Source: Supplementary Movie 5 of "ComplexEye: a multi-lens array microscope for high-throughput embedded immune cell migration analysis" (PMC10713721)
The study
The authors build a microscope with 16 small glass lenses spaced like the wells of a 96-well plate. The optics move while the plate stays still, so many wells of non-adherent, fast immune cells can be filmed in parallel and the cells tracked automatically.

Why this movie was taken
It compares the new instrument with a conventional video microscope (Leica DMI6000 B, motorized stage). Neutrophils freshly isolated from healthy human blood were put in two 96-well flat-bottom plates and filmed simultaneously on both systems at 37 °C. Top row: ComplexEye (4.7x); bottom row: Leica (13.4x). Columns, left to right: PBS (vehicle control), fMLP (10 nM, a formylated bacterial peptide), CXCL1 and CXCL8 (chemokines, 100 ng/ml each). The images are bright-field greyscale; there is no fluorescent marker. One frame every 8 s for about one hour; the clock at bottom right reads hours:minutes:seconds. Scale bar 50 µm (bottom right panel).

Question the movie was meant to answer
How do the cells look and move under each treatment, and how do the recordings from the two microscopes compare?

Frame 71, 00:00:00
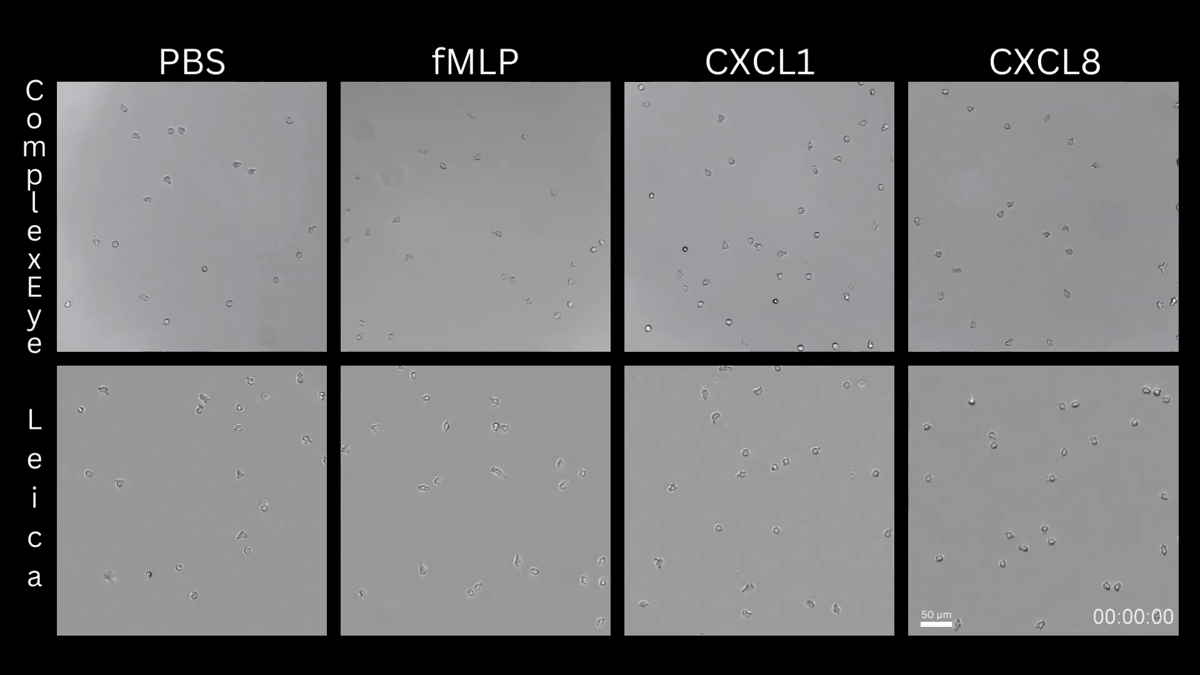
These are human blood neutrophils, short-lived phagocytes that circulate as spheres and crawl when they sense infection. fMLP, which mimics bacterial protein fragments, acts through FPR1. CXCL8 binds CXCR1 and CXCR2, while CXCL1 acts mainly through CXCR2 [PMC6321254]. From other work, all these receptors signal through Gi to PI3K and Rac, driving Arp2/3-branched actin into a leading front, while RhoA and myosin II contract the rear into a uropod. No gradient source is described, so the ligand is probably near-uniform. That makes this a test of chemokinesis: whether cells polarise and how far they wander, rather than whether they steer. PBS reports the baseline, including any priming caused by isolation or contact with the plastic.

At time zero the neutrophils lie sparsely, mostly as single cells, so most have room to crawl without collisions. Their states are already mixed. In the Leica CXCL8 well most are compact and rounded, some with a small protrusion, whereas several in the ComplexEye CXCL8 well are angular or tapered, and one extends three arms. Several fMLP cells are elongated, suggesting early polarisation, but irregular cells also occur in PBS, so shape alone does not yet separate the treatments. Faint rings in the Leica wells are probably left by background subtraction at spots that a cell occupies for much of the recording, so they are not evidence of a second cell type or of unsettled cells. One frame cannot show movement.

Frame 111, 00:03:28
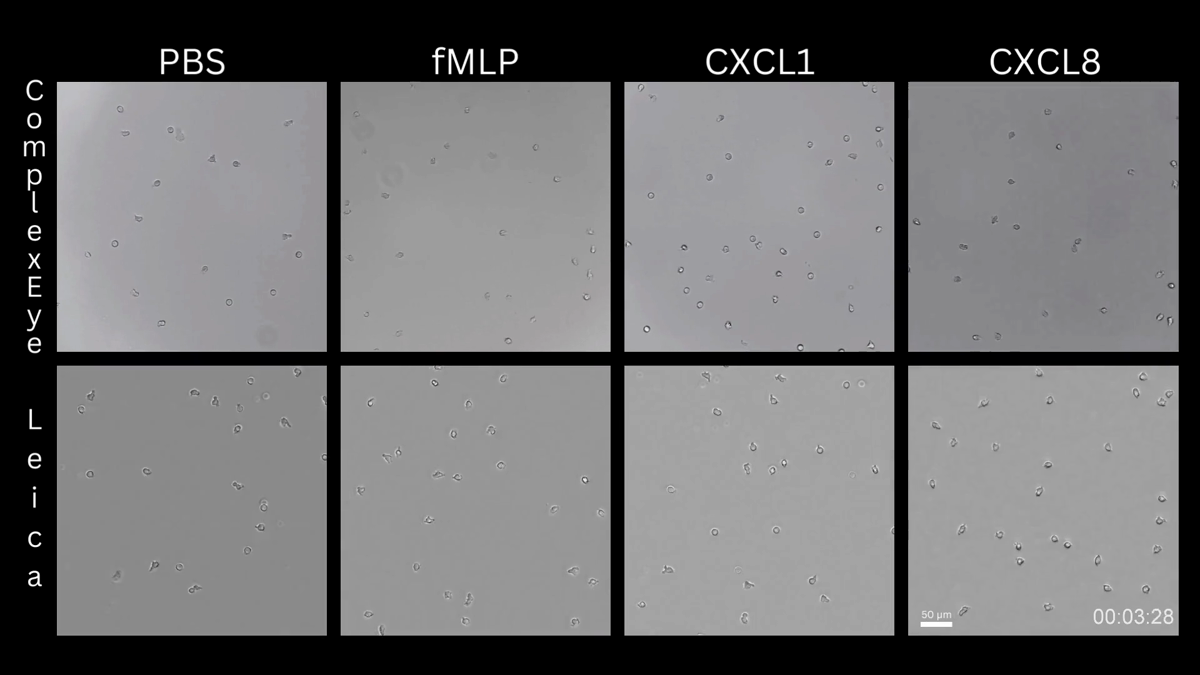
CXCL8 and fMLP are turning resting neutrophils into crawlers on both systems. CXCL8 cells typically end about 25 µm from where they began after 208 s, and fMLP cells about 30–40 µm, against less than 10 µm in PBS. In the Leica CXCL8 well, several cells that began compact now taper, and one of the fastest travels steadily for about 55 µm, roughly 16 µm/min. That persistence implies one stable front, probably Rac-driven actin at the leading edge with myosin II retracting the rear.

CXCL1 cells do no more than PBS cells so far: in both wells most stay round and within about 10 µm of their place, although others crawl or change shape where they sit. Two Leica neighbours repeatedly touch and part with little net travel. CXCL1's reliance on CXCR2, which in other work returns to the neutrophil surface more slowly than CXCR1 [PMC6321254], might explain this.

PBS is mixed, with some cells fixed and others moving 20–50 µm, so a primed fraction crawls without added ligand.

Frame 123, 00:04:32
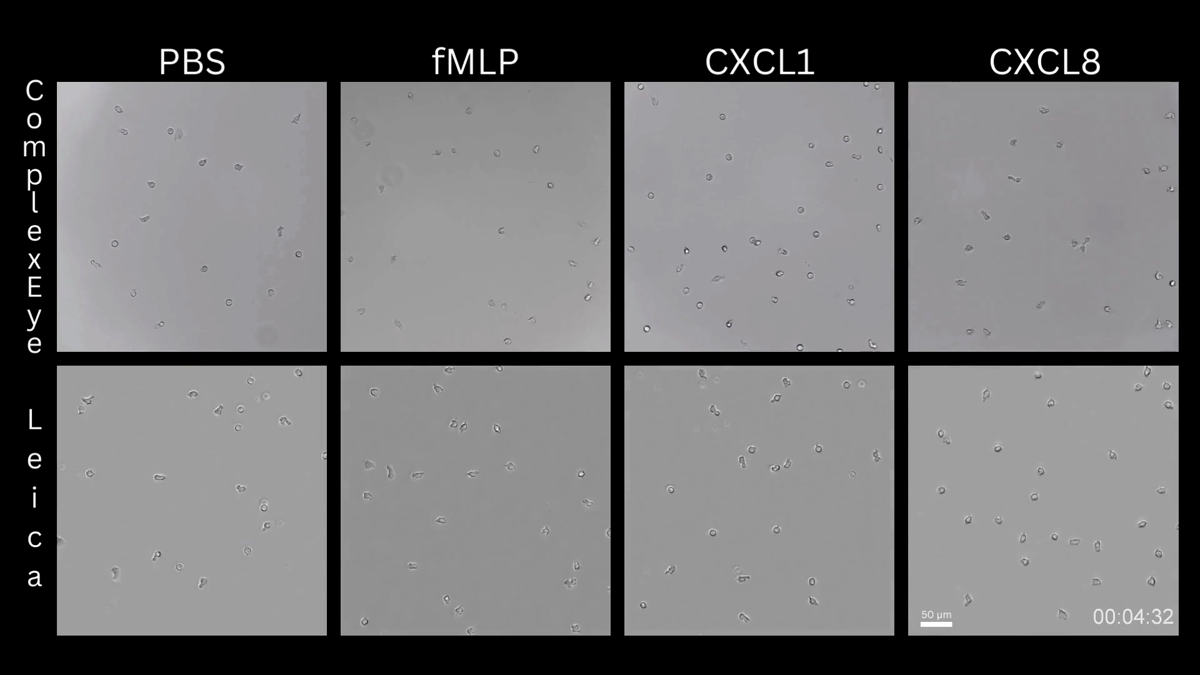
FMLP neutrophils are now crawling clearly, each on its own axis. In the Leica well two neighbours move apart in opposite directions, by roughly 30 and 25 µm in 64 s, and a touching pair separates. Such divergence is what chemokinesis without a shared gradient predicts: each cell probably breaks symmetry internally through Rac-actin feedback.

In Leica PBS, one compact neutrophil draws out into an elongated cell and advances about 20 µm, so polarity arises without added ligand, perhaps from adhesion or isolation priming. Another irregular PBS cell rounds up while several round ones stay fixed, so this activity is uneven and reversible.

CXCL8 cells keep crawling at nearly the fMLP pace. Leica CXCL8 cells look more compact than fMLP cells, yet they typically cover 10–12 µm in this minute, as do those on ComplexEye, while a typical PBS cell shifts only about 3 µm. A compact outline therefore does not mean an idle cell; the front may simply be short. Many CXCL1 cells hold position on both systems, still fitting a weak response.

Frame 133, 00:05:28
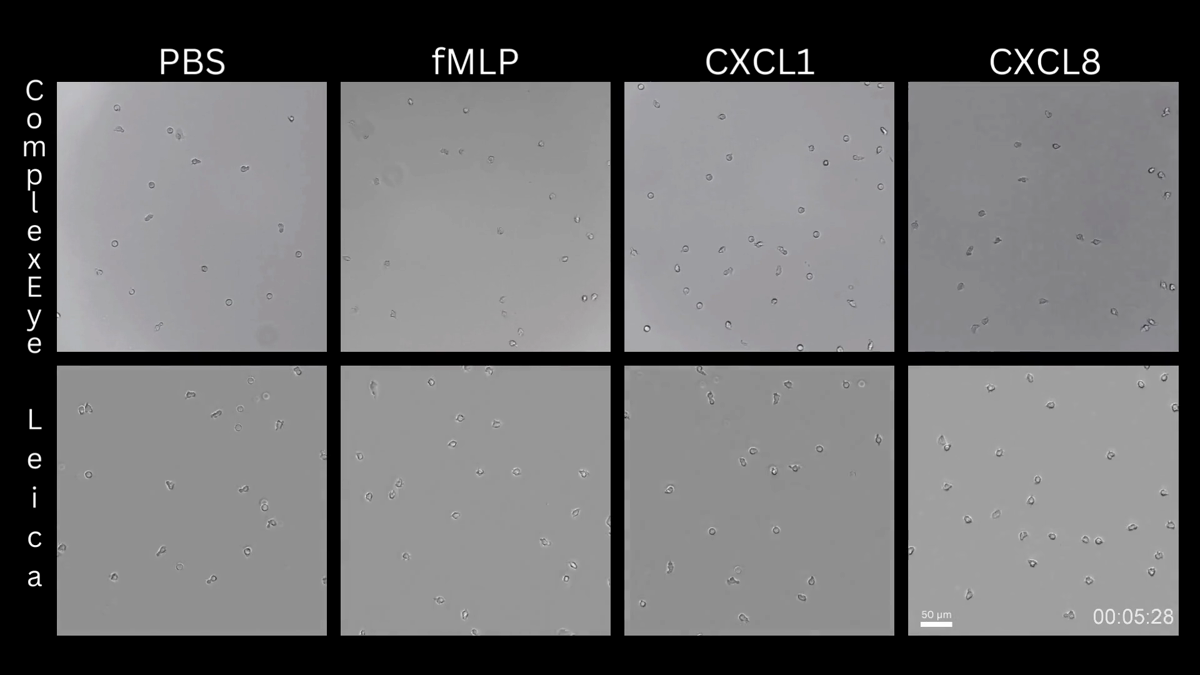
FMLP keeps most cells crawling with no shared direction, at about 13 µm in this minute on both systems. In the Leica well, a touching pair separates to about 40 µm while two other cells close from well apart to near contact. Divergence and convergence in one well fit self-generated polarity better than a common gradient.

Leica PBS shows polarity being remodelled. The elongated cell followed earlier broadens, turns and advances about 20 µm, probably as Rac-driven protrusion shifts to a new side. Another narrows at its waist while creeping forward, which suggests myosin II contraction behind the front, whereas a third loses its elongated shape and rounds up in place. The round cells stay put.

CXCL1 cells mostly hold position. CXCL8 cells sit between: on ComplexEye nearly all shift, typically by about 10 µm, and on Leica by about 7 µm, with roughly a third pausing. In ComplexEye CXCL8, a splayed outline resolves into two cells, so the "three-armed cell" at time zero may also have been cells in contact.

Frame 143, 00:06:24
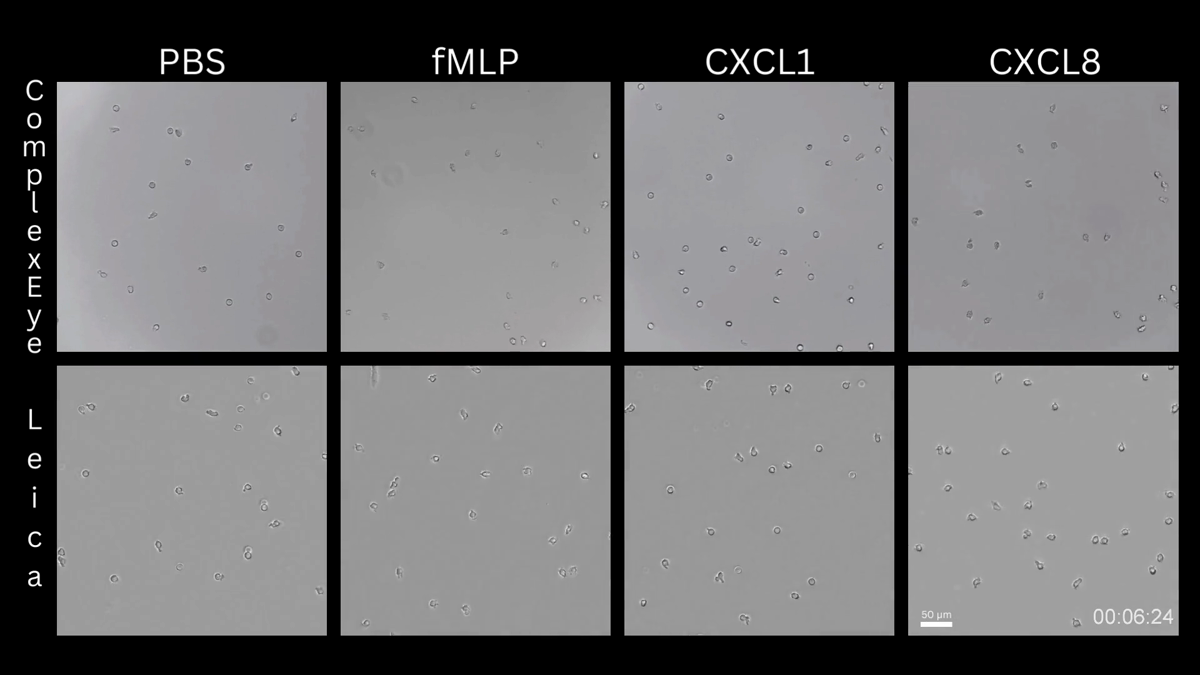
FMLP is still driving the longest single moves. In the Leica well one neutrophil shifts roughly 30 µm in 56 s and several others about 25 µm, along different axes. One touching pair stays together as a stretched doublet while other cells travel, so contact is not always followed by repulsion. A typical fMLP cell moves about 10 µm on either system.

CXCL8 cells remodel while they travel and cover nearly the same ground, typically 9–10 µm on both systems. In the ComplexEye well several tapered or bent cells shorten into compact forms, while one rounded cell draws out, and two close neighbours part. Protrusion and rear retraction are probably cycling step by step without stopping the crawl.

In CXCL1 most cells on both systems stay round and fixed, typically within 2–3 µm, although one Leica cell appears to move about 25 µm. PBS is quieter than in the last interval: its most active Leica cells creep 10–15 µm, which suggests that crawling without added ligand comes in bouts.

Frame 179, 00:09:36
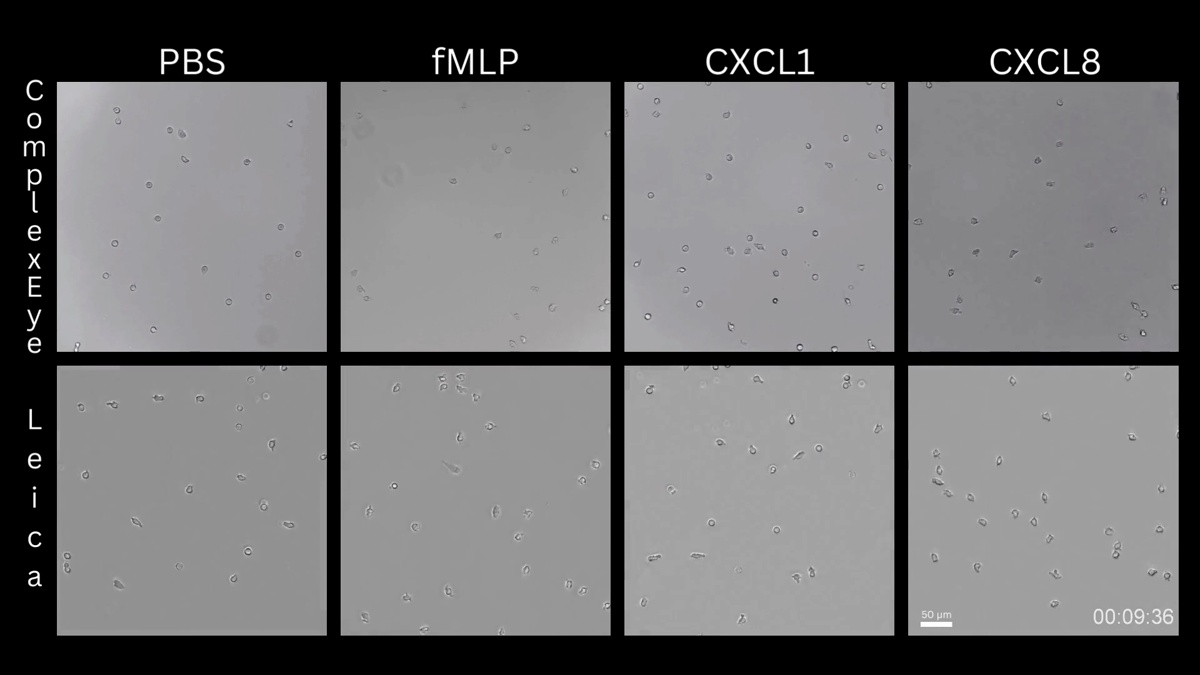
CXCL8 neutrophils are crawling as a population. On ComplexEye every tracked cell relocates in 192 s, typically by about 27 µm, and two creep 30 µm along one heading, near 10 µm/min; on Leica the typical move is about 24 µm. Most therefore probably keep a working Rac front for minutes. Headings differ, so no shared gradient is needed. A nearby pair meets, parts and meets again, so contact neither locks these cells together nor drives them lastingly apart.

In Leica CXCL1 several neutrophils are stretched out and a few have shifted about 25–50 µm, while round cells stay beside them. As many cells move this far in Leica PBS, so the ligand cannot be credited. In ComplexEye CXCL1 most still hold position.

In fMLP the cells keep rearranging, with several gathering near one edge in Leica and one drawn out with a thin tail, probably an unretracted uropod.

PBS now differs between systems: ComplexEye cells mostly stay within 10 µm, whereas several Leica cells move 20 µm or more. The plates are separate, so adhesion or handling may contribute; background subtraction also dims the most fixed Leica cells, which exaggerates the contrast.

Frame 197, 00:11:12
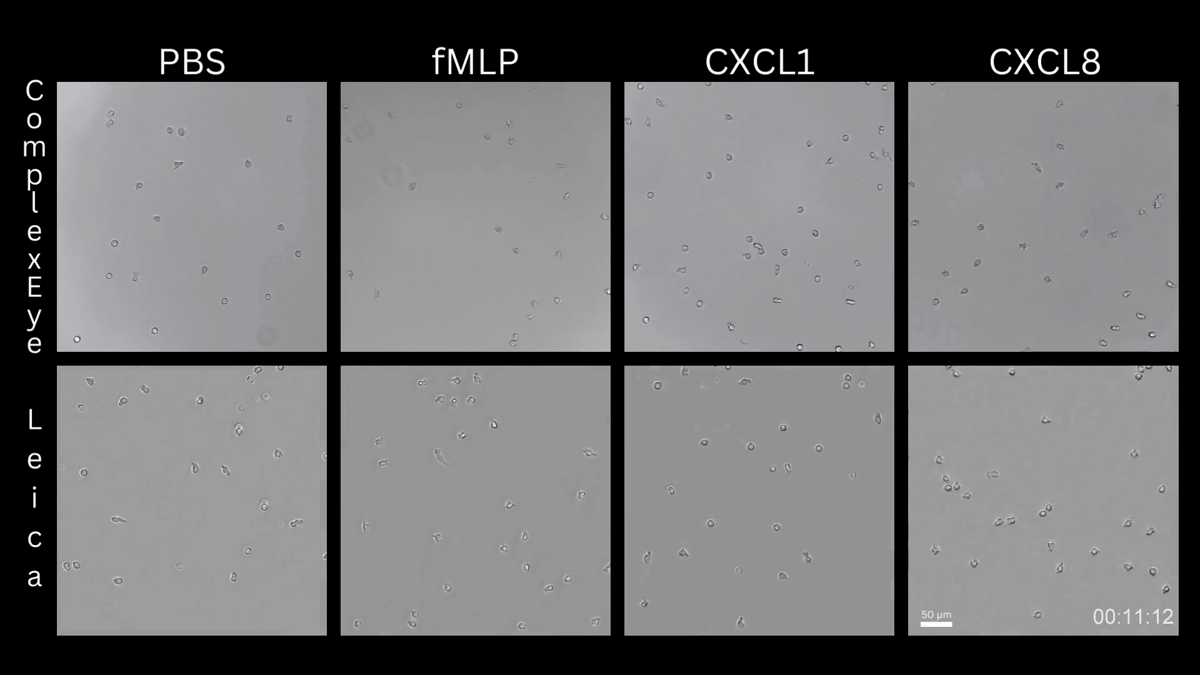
A CXCL1 neutrophil can switch quickly between stretched and compact states. In the Leica well, one stretched cell shortens within 8 s, faster than it could crawl its own length, then creeps about 25 µm in all toward a neighbour. The actomyosin cortex probably pulled in an extended end before a new front took over. Other stretched cells there shorten or turn and a close pair parts, while the round cells keep their places.

Leica PBS stays active: several cells travel about 30 µm in 96 s, and two close from roughly 85 to 50 µm apart, although the typical cell moves only about 5 µm; most ComplexEye PBS cells barely move. This background makes the Leica CXCL1 motility hard to credit to the ligand.

fMLP and CXCL8 stand clear of that background. In ComplexEye fMLP one cell runs more than 60 µm, so a front can persist, and the tailed Leica fMLP cell remains elongated, though shorter. CXCL8 cells typically cover 14–16 µm on both systems, about three times the PBS distance or more, while a Leica chain of neighbours stays together.

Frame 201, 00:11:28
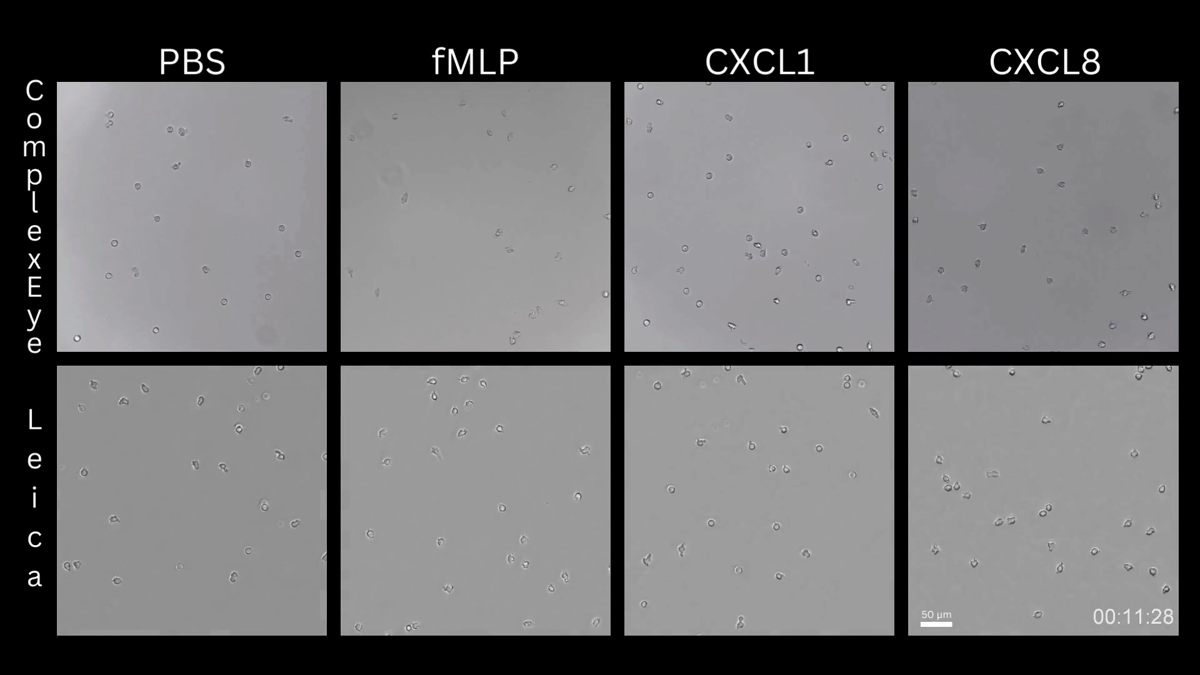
Neutrophils are pulling in extended ends, with and without ligand. In Leica PBS, a cell stretched to about 20 µm behind an advancing front shortens to a compact body with a small protrusion, while a neighbour becomes two-lobed without travelling far. The tailed Leica fMLP cell is also shortening its tail, though some remains, consistent with my idea of an unretracted uropod; myosin II contraction with adhesion release is the likely cause.

fMLP cells remain the most mobile: several Leica cells shift about 10 µm on different axes and the cluster near the edge rearranges. In Leica CXCL1, one cell draws out while the round cells stay in place.

Leica CXCL8 cells keep even their outlines unchanged, and some other wells change only in the second 8 s. These are repeated images, so the stillness is not evidence of arrest. It also makes the 8 s timing I gave for the CXCL1 shortening uncertain, along with any speed over so short an interval.

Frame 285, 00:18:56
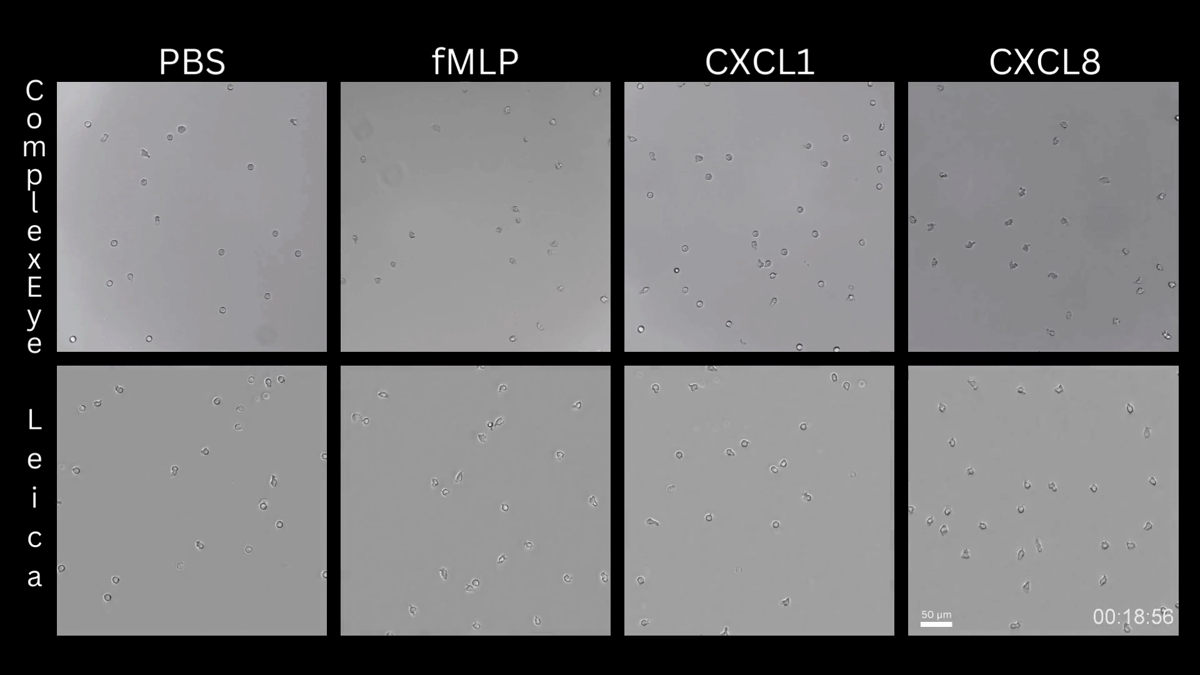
A minority of CXCL1 neutrophils can hold polarity for minutes. In the Leica well, one advances about 90 µm along a nearly constant heading in 448 s, a net 12 µm/min. Another covers a similar net distance, turning as it passes a round, settled neighbour and then continuing. Probably the Rac-actin front can be re-aimed without collapsing, so my account of CXCL1 cells switching between states was too general. Other round cells hardly shift beside them under the same ligand, suggesting differences in priming or adhesion. One stationary cell fades to a faint outline, which is expected where background subtraction cancels a cell that does not move, so it need not be damaged.

Both systems now separate the treatments. CXCL8 cells have typically moved 60 µm on ComplexEye and 40 µm on Leica, and fMLP cells at least as far as 40 µm, while most CXCL1 and PBS cells remain within 20 µm of their starting places. Some Leica PBS cells also travel 30–75 µm, so the CXCL1 travellers there still cannot be credited to the ligand. Close Leica CXCL8 neighbours bunch together and then spread out, so their contacts are reversible.

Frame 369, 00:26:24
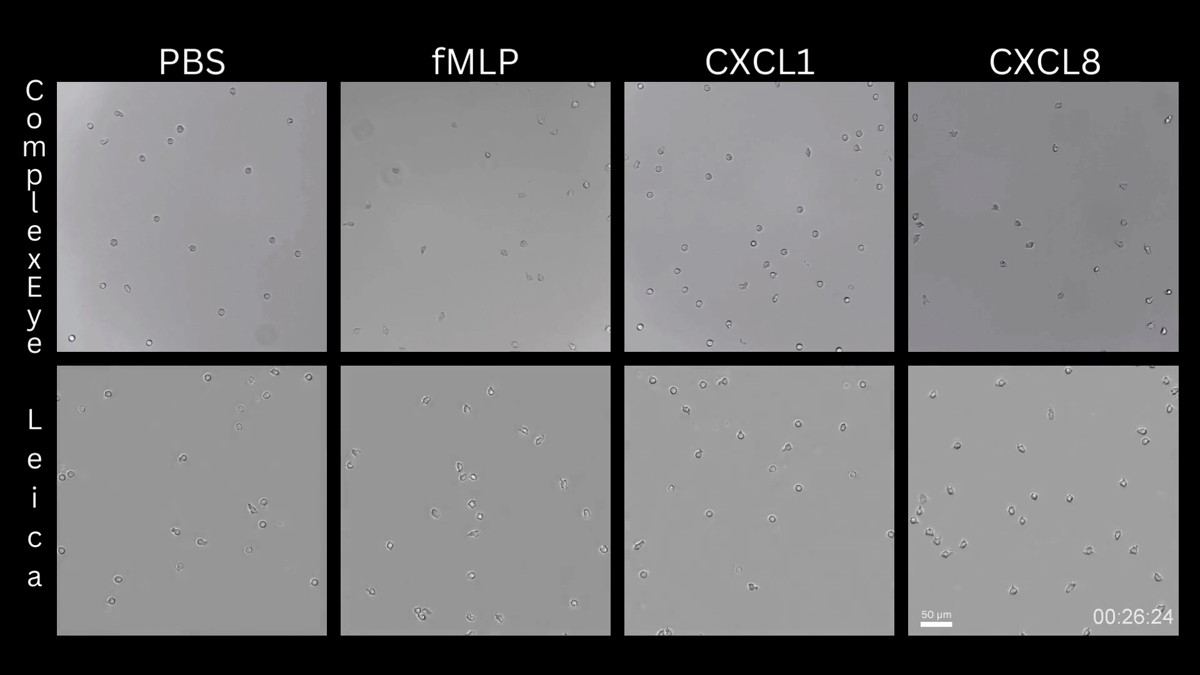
Unstimulated neutrophils can sustain a crawl as well as any treated cell. In Leica PBS, one cell advances about 80 µm on a nearly straight course in roughly 5 minutes, about 16 µm/min, until it nears an almost stationary neighbour. The two then come close and part, and I can't say which is which afterwards. My statement that crawling without ligand comes in bouts was therefore too general: a Rac front, probably primed by isolation or adhesion, can hold for minutes. Another PBS cell creeps up to a round, settled neighbour, stays in contact and slides past, so contact re-routes it without arresting it or dislodging the neighbour.

Such cells are the exception. A typical PBS cell ends within 10 µm of its start on either system, although on ComplexEye one covers nearly 80 µm and two others 40–50 µm. Most ComplexEye CXCL1 cells hold their exact places. CXCL8 cells have instead moved 40–50 µm and fMLP cells about 70 µm on both systems, again supporting a ligand effect. In Leica, fMLP cells keep dispersing and regrouping, and several CXCL8 cells line up loosely; chance encounters would explain this without attractant relay between cells.

